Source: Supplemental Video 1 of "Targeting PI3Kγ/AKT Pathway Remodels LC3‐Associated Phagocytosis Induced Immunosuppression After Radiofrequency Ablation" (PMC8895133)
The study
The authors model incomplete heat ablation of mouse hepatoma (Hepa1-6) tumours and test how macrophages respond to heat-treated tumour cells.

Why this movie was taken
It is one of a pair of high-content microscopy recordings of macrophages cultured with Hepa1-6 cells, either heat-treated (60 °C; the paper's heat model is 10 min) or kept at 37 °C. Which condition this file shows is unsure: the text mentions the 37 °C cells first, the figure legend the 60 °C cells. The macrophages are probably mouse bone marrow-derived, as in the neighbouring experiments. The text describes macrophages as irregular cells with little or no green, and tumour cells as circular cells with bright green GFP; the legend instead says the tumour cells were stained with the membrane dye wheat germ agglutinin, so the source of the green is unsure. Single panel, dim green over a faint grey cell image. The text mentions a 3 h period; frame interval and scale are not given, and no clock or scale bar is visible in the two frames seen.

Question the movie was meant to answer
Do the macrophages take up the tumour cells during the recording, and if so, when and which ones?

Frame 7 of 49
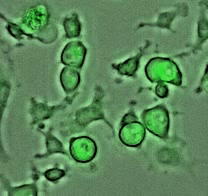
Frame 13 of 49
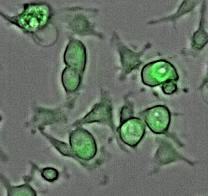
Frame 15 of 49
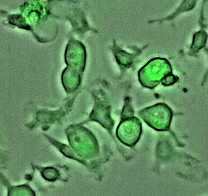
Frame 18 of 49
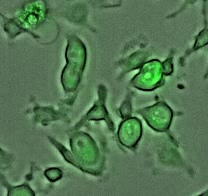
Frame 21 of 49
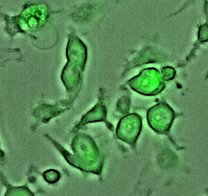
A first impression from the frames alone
The large labelled cell appears to rotate by roughly a third to half a turn, carrying the small body with it. The notes read the small body as crawling or climbing up the flank. The frames suggest something else: four landmarks turn in the same sense. The small body goes from the base (7-11) to the lower flank (13-15) to the upper flank (17-21). The label-poor lobe moves from the left side (7-9), through lower left (13-15), to the base and then the lower-right rim (17-21). The nucleolus shifts from the right half (9) through the middle (15-19) to the left half (21-24). The brightest label pool moves from left of the nucleolus to its right. Independent crawling by the small body would not reorder the cell's interior. The inference is that a weakly attached cell rolled or spun, with the body stuck to its surface. Much of the turn falls around 15-17, when the neighbouring macrophage-like cell arrives, so macrophage traction could supply the torque, but some turning began before contact. If so, the small body's apparent motility before it looked dying is not established.

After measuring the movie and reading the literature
A live tumour cell turned, carrying its attachment
In one living liver tumour cell, the interior, outline and a small attached body all shifted anticlockwise together over about an hour, best explained by the cell turning a quarter to a third of a turn, although the body also moved by itself near the end.

The decisive tests, a nuclear dye, surface beads, finer intervals and a culture without macrophages, cannot be run on this file. An automatic body tracker I added also failed from frame 12, so the body's path is hand-marked. What follows concerns one cell, the only one with a trackable attached body.

Early on, a bright nucleolus sits at the right of this large cell, a crescent of label lies left of it, a label-poor lobe forms the left end, and a small round body hangs below. Over the next dozen frames the crescent moves from left to bottom to right, the lobe swings to the lower side, and the body travels from base to upper right flank, all anticlockwise.

From frame 7 to 20 the label turned 143 degrees and the body 129, their offset staying between 44 and 77; marking error adds about 9 degrees. The outline's long axis turned 62 degrees by frame 17, which argues against a nucleus circulating inside a fixed cell. Rotating the interior by 70-100 degrees matched frames 17-19 to frame 8 far better than no rotation.

Other measurements are less kind. Summed step-by-step registration gives only 56 degrees by frame 17, body and label steps correlate weakly, and label direction alone swung over 100 degrees in 3 of 11 other cells. The case therefore rests on label, outline and body agreeing. I put whole-cell turning at 65%, with 60 degrees as a floor and 100-140 as best estimate.

Two parts of the interpretation need narrowing. The body is not only a passenger: from 16 to 17 it jumps 44 degrees while the label moves 14, then shows a hook and a tail, and it stops after 20 while the interior pattern continues. And the visible macrophage did not start the turn: 60-70% was complete at frame 16, when a gap still shows. Respreading, or pulling by the body, are candidates; the cause is untested.

Supplemental Video 2 gives no clear repeat (0 of 1).

The paper does not mention the event. Figure 3C crops this movie as 'live cells' but almost wholly excludes the cell; frame matching suggests 5 minutes per frame, hence about an hour (inference). Turning of carcinoma-cell interiors with surface beads and of cell pairs is published. What remains is one modest instance, and a caution: a body's climb around a cell is not proof of crawling.

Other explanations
1. Body crawls round a fixed cell, all of frames 7-20: about 8%; interior and outline also turn. As a contribution at 16-18: about 50%.
2. Nucleus and cytoplasm circulate within a still outline, dorsal surface carrying the body (as in Caco-2): about 12%. Against: outline axis +62 deg and the lobe moves.
3. Independent remodelling of label, nucleus and shape with coincidental body motion: about 15%, raised because label direction swings over 100 deg in 3 of 11 other cells. It probably explains most change after frame 20.
Within the favoured account, possible drivers: own respreading or uneven detachment; traction by a live small body, about 25% (opposite displacements and processes for; unknown identity, later round and greener, against); neighbouring macrophage from the start, about 10% (timing against). None tested.
4. Out-of-plane rolling may contribute; untestable in one plane.
5. Drift, flicker, compression: under 3%.

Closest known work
Nearest: PMC12387757 (passages opened): isolated Caco-2 carcinoma cells rotate nucleus and cytoplasm at about 50 deg/h, always clockwise, and dorsal beads rotate. Same: interior and surface cargo turn in a carcinoma cell. Different: well spread, over 8 h, opposite sense; here a brief turn of a poorly spread cell whose outline turns too, roughly twice as fast on inferred time.
PMC10259515 (passages opened): zebrafish hair-cell pairs rotate up to 180 deg, with in vitro cell-pair rotation reviewed. Same: adherent pair turning. Different: sister cells in tissue, similar size.
Not opened, search listing only: PMC6050267, PMC12582641 (keratocyte cell-body rolling); PMC5349612 (rotation under shear).
What is left as new: one example in a tumour-macrophage coculture with an attached small body. Searches in checks surfaced no such report.

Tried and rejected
- Automatic body tracking: failed from frame 12; hand marks kept, with jitter test.
- Label direction as a stand-alone rotation test: rejected, 3 of 11 other cells also exceed 100 deg.
- Summed frame-to-frame registration: underestimates and does not separate target from neighbour A by frame 24.
- Rigid angle beyond frame 20: label and luma peaks disagree.
- Single-step correlation: weak (r = 0.37, 0.04).
- Automated pale-lobe angle: unreliable at 11, 18, 22-24.
- Macrophage contact as initiator: rejected on timing, subject to unseen processes.

